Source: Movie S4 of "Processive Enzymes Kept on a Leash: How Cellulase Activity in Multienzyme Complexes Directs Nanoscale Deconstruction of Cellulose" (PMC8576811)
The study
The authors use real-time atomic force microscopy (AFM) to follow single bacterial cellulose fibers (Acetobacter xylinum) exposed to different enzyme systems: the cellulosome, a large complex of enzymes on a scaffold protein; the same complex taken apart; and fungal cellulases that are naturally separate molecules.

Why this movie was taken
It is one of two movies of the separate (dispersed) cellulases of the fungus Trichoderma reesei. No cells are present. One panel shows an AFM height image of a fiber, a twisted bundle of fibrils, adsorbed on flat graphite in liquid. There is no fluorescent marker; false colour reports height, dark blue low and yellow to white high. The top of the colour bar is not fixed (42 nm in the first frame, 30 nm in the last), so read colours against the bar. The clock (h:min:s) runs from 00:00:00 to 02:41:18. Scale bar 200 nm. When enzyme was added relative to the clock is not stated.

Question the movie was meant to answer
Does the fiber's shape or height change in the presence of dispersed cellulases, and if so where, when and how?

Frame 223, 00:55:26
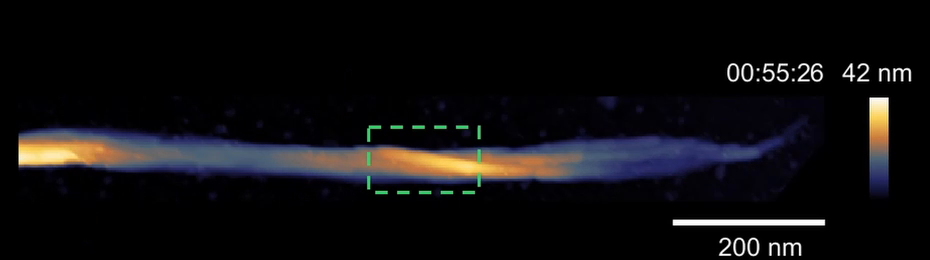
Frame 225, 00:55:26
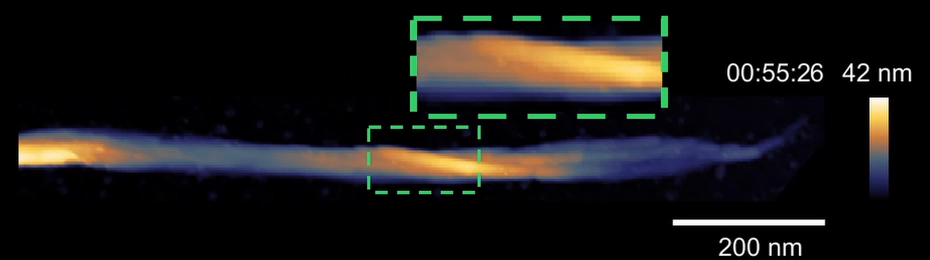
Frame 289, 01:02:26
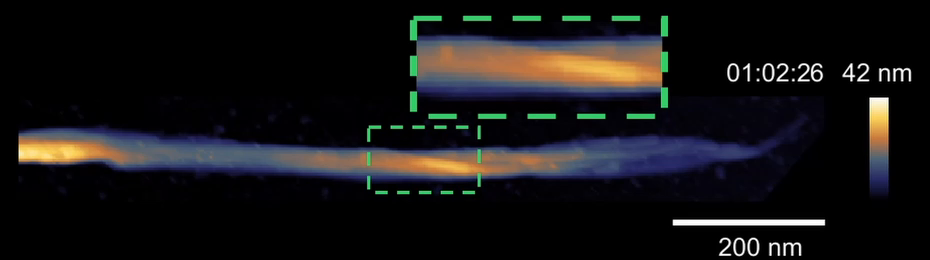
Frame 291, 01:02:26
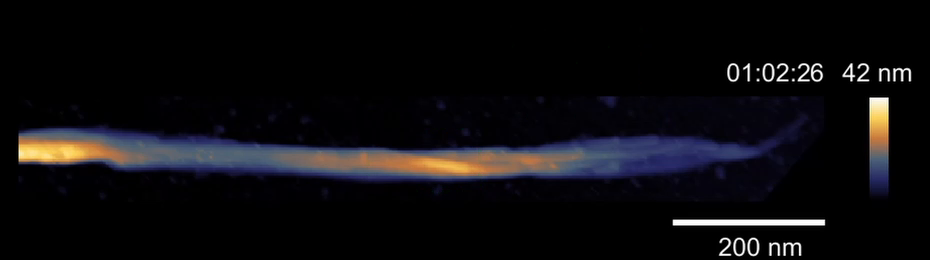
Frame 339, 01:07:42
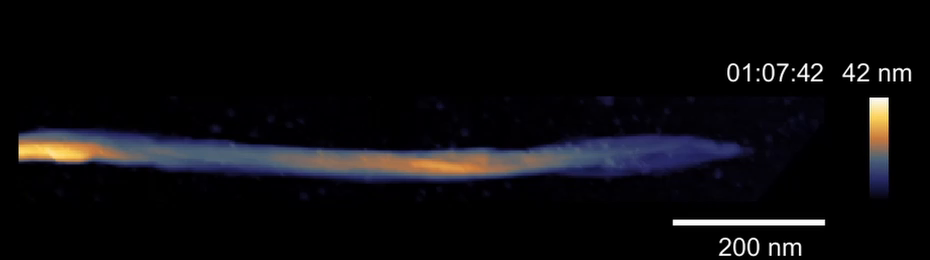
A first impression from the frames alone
Raised lumps form at bundle ends shortly before sudden cellulose loss. Seen: a raised particle sits on the crest at 42:42 and is gone later, during the interval when the front speeds up. Lumps sit on the ragged crest end at 58:56, and the end is cut back and smooth by 01:02:26. A bright oblique patch appears on the crest's tail side at 01:13:39, before that bundle is shortened. The broken end of the isolated segment swells above its earlier height at 02:16:46 and 02:18:31, then most of it is gone at 02:20:16. Established: cellulases remove cellulose and cannot add it, so extra height must be bound protein, lifted or folded fibrils, or a tip effect. Later work on this system reports transient endo-exo clusters that strip several layers (PMC9442579). Inference: the lumps may be enzyme crowds or loosened fibril ends that come before a burst, which would make loss partly predictable. There are only about four cases and they were picked by eye.

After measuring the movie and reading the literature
Fiber bumps do not clearly foretell cellulose loss
Bumps do appear on a cellulose fiber while fungal enzymes digest it, but on this one fiber spots with a bump did not, on average, lose measurably more in the next one or two scans than similar spots without one, and in one of two swollen broken ends the volume fits the fiber's own material piling up.

Two tests this idea needs could not be made or were not made: what the bumps consist of (no label, phase or retrace data), and whether bumped bundle ends lose more than unbumped ends at the same distance from the front. What follows concerns one fiber, all bumps pooled.

Cellulases remove cellulose, so a place that grows taller during digestion must hold bound protein, displaced cellulose or an imaging error. The first reader saw four such places and proposed that they precede bursts of loss. I recovered heights from the colour bar for 82 scans.

The bumps are partly as described. The 42:42 particle is circled, and the best-fitting SI caption says such circles mark cellulases. The crest there changes little over the next scans, but the particle's side footprint lost 3.2 nm against 1.8 at matched sites, which favours the first reader. At 58:56 the ragged end barely rises on average, then loses 3 nm. At 01:13:39 a 1.3 nm rise precedes a drop on a bundle already thinning. The tail segment swells from 6.8 to 10.8 nm at one position, then falls to 6.5.

As that swelling appears, the segment's end retracts and total volume stays at 23.9 thousand cubic nm. Pile-up or pushing of loosened cellulose is the simplest reading, an inference. The segment had lost a fifth of its volume in the preceding scan, so swelling did not precede the onset of loss. The left broken end also swells (02:04:30), but gains volume with no visible source. The budget thus supports pile-up in one of two.

Do bumps predict loss? Of 37 testable bumps, 14 exceeded their matched sites after one scan and 17 after two; medians were 0.26 against 0.59 nm and 1.02 against 1.10 nm. Against this, 7 of 37 fell in the top tenth of matched loss after two scans, where about 4 are expected, though 9 fell in the bottom tenth. In reverse, 18 of 116 abrupt losses followed a bump, against 14 in an earlier window; for the largest, 2 of 23 against 3. Two other movies show bumps without excess loss. Four hand-picked end rises were all followed by loss, so loose ends remain open.

The source describes arrival followed by segment loss for cellulosomes, but continuous thinning here. PMC9442579 shows enzyme clusters starting bursts, in steps of about half a minute, too brief for 105-second scans; height gain on binding is also in print. The general predictive claim is not supported. What is left is a modest two-case end swelling of untested cause.

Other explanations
(a) Endo-exo enzyme clusters that start a burst (about 15% as the general cause). For: PMC9442579 finds clusters of 3-4 enzymes starting multilayer steps, also at fibril ends; the 42:42 particle is labelled by the authors as cellulase and its side footprint lost more than matched sites. Against: those steps average 40 nm at 1.2 nm/s, about half a minute (my arithmetic), shorter than one 105 s scan; pooled tests show no excess. Slow sampling also means this movie cannot rule such clusters out.
(b) Tip or feedback effect (about 20% for individual bumps). For: whole-image offset at 39:11-42:42; Fig. S14 shows an upward spike near 100 min in all three sections. Against: the left-end swelling holds four scans, and I saw no matching all-fiber rise near 100 min in the movie kymograph, so that spike may lie in scans left out or on a different time axis.
(c) Twist relaxation or lifting of a freed end, without folding (about 30% for the left end). For: a gain with no matching loss. Not testable from height alone.
(d) Selection by eye plus return to baseline. 81% of bumps drop more than 1 nm from their own top. This can explain much of the impression but not the cases that end below the earlier level.

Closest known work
Nearest: PMC9442579 (opened, passages), same group and fiber system at about 10-fold faster imaging. Transient clusters of 3-4 endo- and exocellulases begin rapid multilayer loss at defects and loose ends. Same: added height from enzyme before local loss. Differs: single-molecule resolution and short steps; no end swelling in the passages read.
PMC4828794 (opened, passages): enzyme binding raises cellulose height (about 4 nm with CBH I and beta-glucosidase; 5-10 to 15-20 nm with EG) before hydrolysis lowers it, and peeled fibers form peaks of 11-24 nm. Same: added height from protein or lifted fibrils. Differs: pretreated cellulose.
PMC8576811 (source, opened): cellulosome arrival followed by segment loss.
Search hits only, not opened: PMC8390518, PMC5815216, PMC9968341.
Left as new: two broken ends on one fiber that thicken for minutes before losing that height, one with an unchanged volume budget; and the pooled test that finds no excess loss after bumps.

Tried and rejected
The first colour-bar inversion was contaminated by an anti-aliased edge and redone. A reverse test with poorly matched controls was replaced by symmetric before/after windows. The lower one-scan loss at bumps (p about 0.02 here; also in the two other movies) is not claimed as protection: bumps that persist raise the reading, and the clustered interval includes zero. Four of the 41 features had too few matched sites and were dropped (three at 26:32, one at 57:11). Areas saturated in the 30 nm range and overlay pixels were excluded. The data are compressed video, not raw height. No test with added synthetic loss was run, so the smallest detectable excess is given only by the intervals (about +0.1 nm after one scan, +0.6 nm after two).

